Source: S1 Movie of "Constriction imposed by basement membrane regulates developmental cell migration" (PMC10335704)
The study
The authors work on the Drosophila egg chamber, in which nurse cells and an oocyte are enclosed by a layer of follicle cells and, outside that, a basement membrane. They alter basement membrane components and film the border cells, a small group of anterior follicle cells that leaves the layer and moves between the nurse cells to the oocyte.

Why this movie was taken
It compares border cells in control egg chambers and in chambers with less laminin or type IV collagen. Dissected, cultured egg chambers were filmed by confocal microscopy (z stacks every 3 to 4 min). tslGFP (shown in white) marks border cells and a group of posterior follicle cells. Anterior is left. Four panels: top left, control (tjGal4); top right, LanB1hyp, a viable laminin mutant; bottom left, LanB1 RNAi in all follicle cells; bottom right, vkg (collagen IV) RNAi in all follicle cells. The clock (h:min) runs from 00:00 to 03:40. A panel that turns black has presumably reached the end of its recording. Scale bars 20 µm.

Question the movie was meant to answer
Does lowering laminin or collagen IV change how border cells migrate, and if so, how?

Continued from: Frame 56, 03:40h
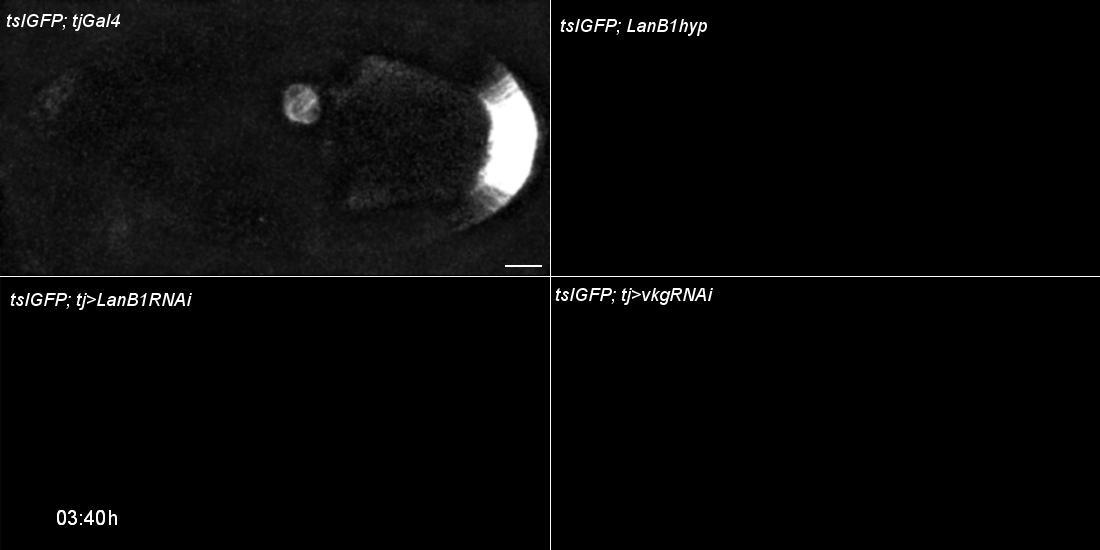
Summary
In stage 9 egg chambers, border cells, probably induced by polar cells through JAK/STAT signalling, squeeze between nurse cells toward the oocyte. Other work assigns guidance to PVR and EGFR acting on Rac [PMC9556596] and probable grip to E-cadherin. All four clusters start near the anterior end (00:00) and move posteriorly as cohesive groups in uneven steps: leaders extend, followers close up, and side projections come and go.

By 01:20 the control cluster has moved about 50 µm relative to its posterior pole and the others about 55-60 µm. LanB1 RNAi trails a thin rear process from about 00:44 to 02:00, reaches the oocyte by 02:04, shortens and widens against it, then settles. The vkg RNAi recording ends en route after 01:52. LanB1hyp comes within about 10 µm by 02:32, before its recording ends. Control migrates until about 03:20, then rounds up and stalls 6-8 µm short of the oocyte through 03:40, probably because productive protrusion ceased. Meanwhile the oocyte's anterior border advances by roughly 11-15 µm by 01:48 in the three chambers where it can be seen.

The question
Partly. The movie fits modestly faster or less interrupted migration after loss of either matrix component. By 01:52, measured against the posterior pole, clusters have travelled about 65 µm in control, 75 µm in LanB1hyp, 80 µm in LanB1 RNAi and 85 µm in vkg RNAi. The collagen IV lead is therefore at least as large as the laminin lead, although its arrival is not filmed. Control falls behind mainly in the first 28 min and from 01:20 to 01:48; between 00:28 and 01:20 it keeps pace, so late detachment and pausing explain much of the gap.

Arrival order overstates the difference, because cluster centres began about 145 µm from the oocyte in control, 130 µm in LanB1hyp and 110 µm in LanB1 RNAi. Direction and cohesion appear preserved. Side protrusions occur in every genotype, including control at 02:40, so altered protrusion is not established. Each genotype is one chamber. Collagen IV depletion softens the basement membrane in other work [PMC5503509], but reduced nurse cell compression remains a guess here.

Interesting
1. The posterior follicle cap in LanB1 RNAi is broken into patches with a rounded lobe at the pole from 00:00, but stays columnar in control and LanB1hyp. Integrin loss disrupts the epithelium at chamber ends [PMC6918751], so weak laminin-integrin adhesion is a candidate, yet both laminin conditions were reported to lower laminin similarly [PMC5507772]. I am confident of the pattern, not the cause. Test: stain laminin and polarity markers in both conditions, and time the RNAi before or after the epithelium forms.

2. The vkg RNAi cluster advances at its average pace, about 0.7 µm/min, while a long lateral projection is out (01:20-01:36), so side protrusion and progress can coexist. In control, the front is forked during a slow spell at 02:44-02:56. Whether a side protrusion slows the group may depend on which nurse cell junctions it grips. Confidence is low, from one event each. Test: label nurse cell membranes, score speed against protrusions, and photoinhibit Rac in side protrusions.

3. A thin process trails the LanB1 RNAi cluster for over an hour without stopping it, and is nearly gone only once the cluster has docked, in a step when the chamber also turned. It may be a stretched rear cell or an unreleased tether. Confidence is high that it exists, low on its nature. Test: single-cell membrane labelling, and laser cutting of the process to see whether the cluster recoils or speeds up.

